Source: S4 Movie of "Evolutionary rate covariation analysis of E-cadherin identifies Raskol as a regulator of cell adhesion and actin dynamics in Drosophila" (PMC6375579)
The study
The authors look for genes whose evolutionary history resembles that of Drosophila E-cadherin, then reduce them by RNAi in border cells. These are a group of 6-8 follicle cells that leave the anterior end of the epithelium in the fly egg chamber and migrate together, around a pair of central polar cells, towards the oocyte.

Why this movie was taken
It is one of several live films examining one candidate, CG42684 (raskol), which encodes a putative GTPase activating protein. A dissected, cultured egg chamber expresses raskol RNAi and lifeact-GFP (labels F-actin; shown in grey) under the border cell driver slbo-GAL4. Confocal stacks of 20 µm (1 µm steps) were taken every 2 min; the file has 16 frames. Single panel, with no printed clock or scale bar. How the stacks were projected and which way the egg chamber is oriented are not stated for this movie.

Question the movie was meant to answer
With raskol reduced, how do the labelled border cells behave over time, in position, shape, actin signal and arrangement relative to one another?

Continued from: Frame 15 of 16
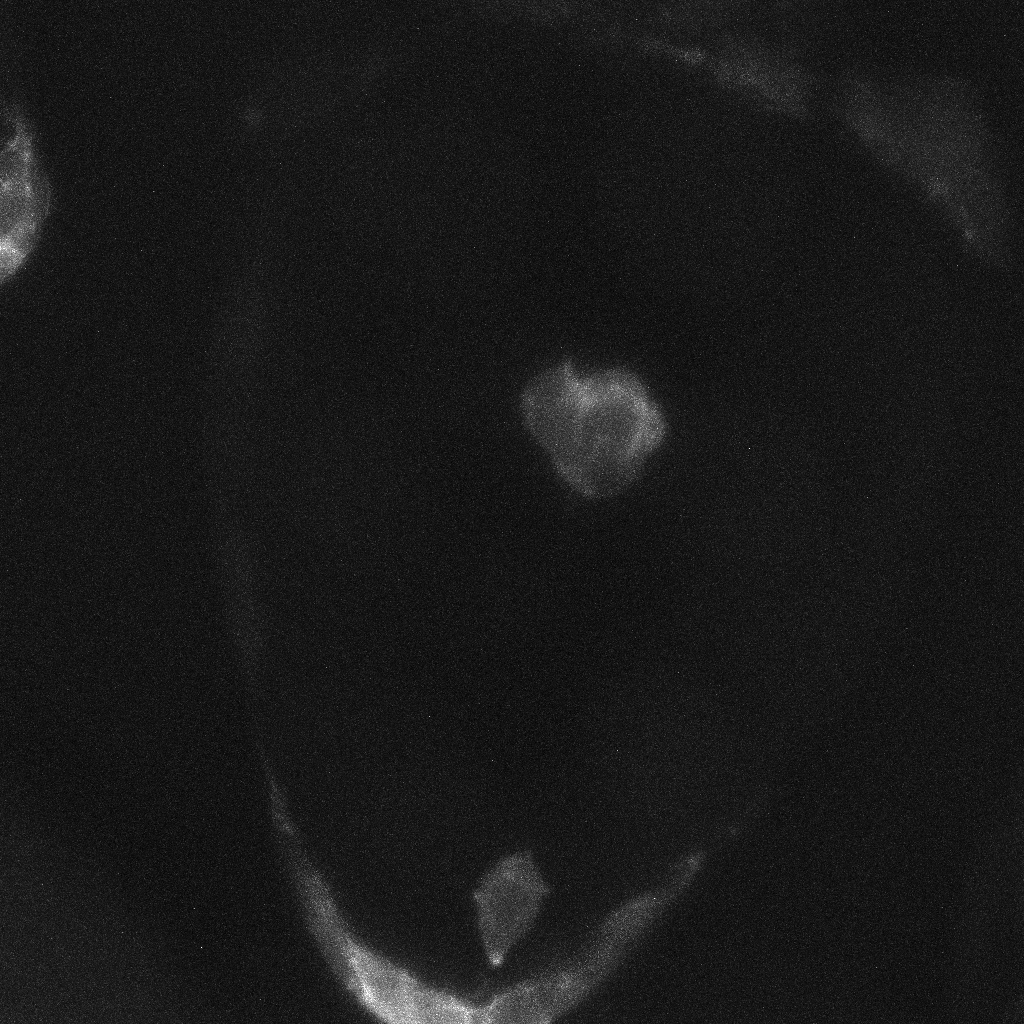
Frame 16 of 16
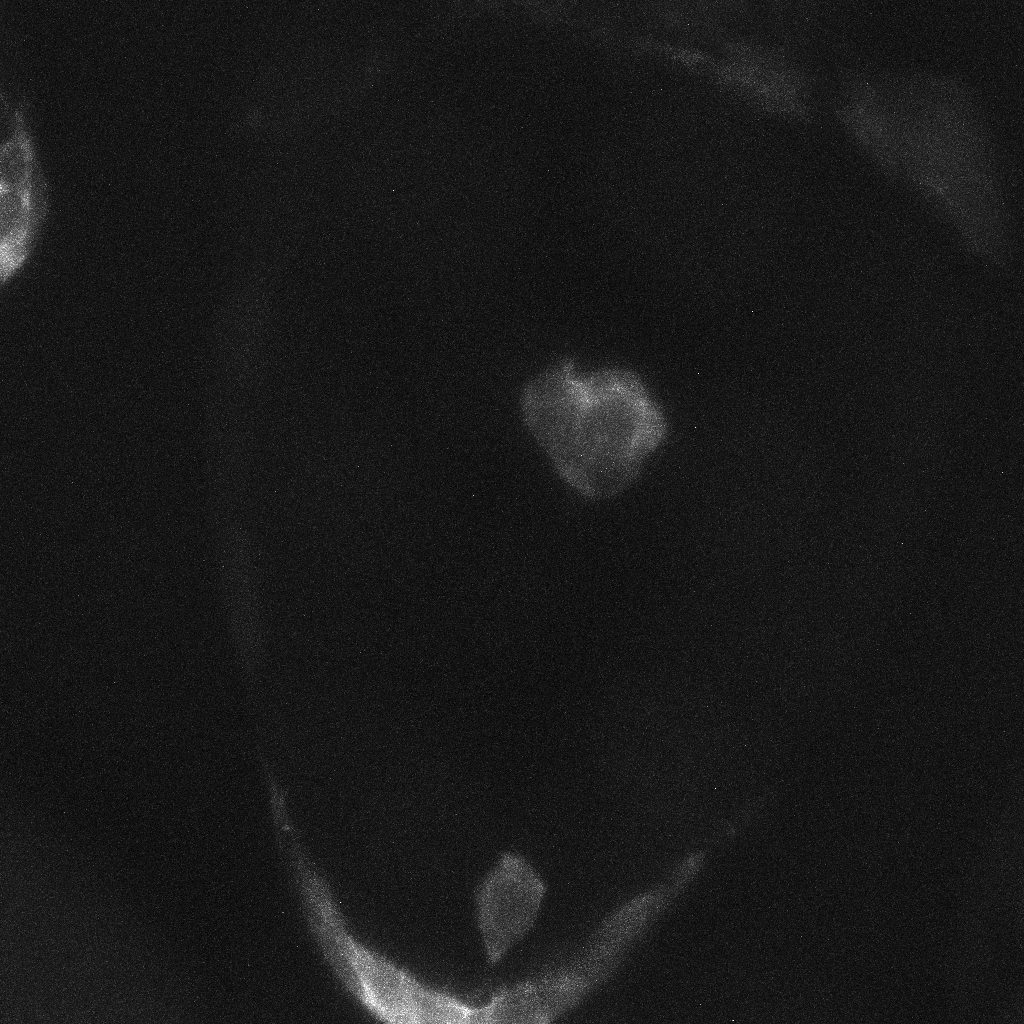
The trailing cell takes back most of the corners it had just pushed out. Its flanks smooth within two minutes, one more completely than the other, and its oocyte-facing end narrows to a small blunt tip. Its tail keeps nearly the same reach but loses most of the F-actin-rich spot that had marked its end for about fourteen minutes, so the tail's shape does not depend on that spot. Such quick loss of the corners fits weak, unstabilised protrusions followed by cortical retraction. It makes fixed adhesion points less likely as their cause, although adhesions could also have let go.

The border cell cluster ends the film where it began, after about thirty minutes, still cohesive and with the same lobes and no long leading protrusion. Its F-actin keeps the same pattern of cleft and crescent but has dimmed by about a sixth over the film. The trailing cell and the anterior follicle cells have not dimmed, so this is either gradual actin loss or a change in depth, not simple uniform bleaching. The follicle cells near the oocyte have crept slightly toward the cluster, probably through growth or drift, so the small change in spacing is not due to the cluster advancing. Weakened guidance or poorly polarised actin after Raskol loss could explain a stalled group and a separated cell, but one egg chamber cannot separate that from a long pause or culture effects.

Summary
Border cells leave the anterior epithelium as a cohesive group. They travel by coupling front-biased, Rac-driven actin protrusion to E-cadherin traction on the nurse cells. Here, with raskol RNAi, the cluster has already detached at 0 min and lies more than halfway to the labelled follicle cells that probably border the oocyte. It stays there for 30 min, shifting by only about 2% of its own width, and not toward the oocyte. It keeps its lobes and an uneven F-actin pattern, strongest in the cleft between two lobes and in a crescent around one, without a long leading protrusion. In the companion control film the cluster advances about 0.4 of its width in the same time and keeps remaking finger-like protrusions at its front.

A separate labelled cell, probably a border cell left behind, stays near the anterior epithelium. It extends both ends by 8 min, retracts them by 12 min, extends them again by 16 min, then loses its front point by 20 min while keeping its tail. It forms a brief front nub around 22 min, becomes angular at 28 min, and is smoother at 30 min. Its body never advances; between about 12 and 20 min it slips back by about 5-7% of its length, while a faint strand comes to link its tail with the epithelium. Actin assembly and retraction therefore continue there, but probably without lasting polarity or enough forward traction.

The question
The movie answers the descriptive question partly. The cluster does not migrate measurably and hardly changes shape. Its F-actin keeps the same uneven distribution (frames 1, 5, 9, 13 and 16) but dims by about a sixth. Its cells remain together, but one probable border cell is separate throughout. That cell changes shape repeatedly without travelling forward: both ends are pointed in frames 5 and 9, and the front is blunt in frame 13. The separation predates the film, so its origin is unseen. Individual cells within the cluster, and any rearrangement among them, cannot be followed. The control film moves and this one does not, but another raskol RNAi film of the set shows a highly protrusive cluster that does shift, partly with the surrounding nurse cells. With one chamber per film, neither stalling nor separation can be attributed to Raskol loss.

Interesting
1. The trailing cell extends and retracts at several sites, its front and tail can change independently, and an F-actin-rich spot marks its tail tip from 16 to 28 min. Local Rac activity without a stable leader could explain the shape changes; a tether to the epithelium could explain the backward slip and the faint strand at 20 min. The changes are clear; the cause is uncertain. A Rac FRET sensor with a membrane marker, in control and RNAi cells, plus laser cutting of the tail, would help.

2. The cluster has almost no protrusion. In other work, tight clusters lacking large protrusions have continuous peripheral actin cables and migrate slowly, and blocking Rac at the leading protrusion produces this state [PMC9556596]. This cluster looks similarly compact, but its periphery is not evenly labelled, so continuous cables are not shown. Late migration is also normally slower [PMC10335704]. It may be late as well: slbo-GAL4 is also active in centripetal cells [PMC7589894], and if the band near the oocyte is centripetal, the chamber may be old for a cluster at this position. I am unsure, since staging is not given. Oocyte length, follicle cell position and myosin imaging in matched controls would test both ideas.

3. Follicle cells change too. Near the oocyte, an F-actin focus on the nurse-cell-facing edge is strong at 24 min and back near its starting level by 28 min. At one lateral border of the anterior cap, an F-actin-rich edge creeps toward the tip and loses over half of its excess signal between about 10 and 30 min. Transient contraction and a withdrawing cell edge are possible, but focus drift or a slight roll of the chamber could contribute. Imaging myosin and E-cadherin together through deeper, faster stacks would distinguish these.

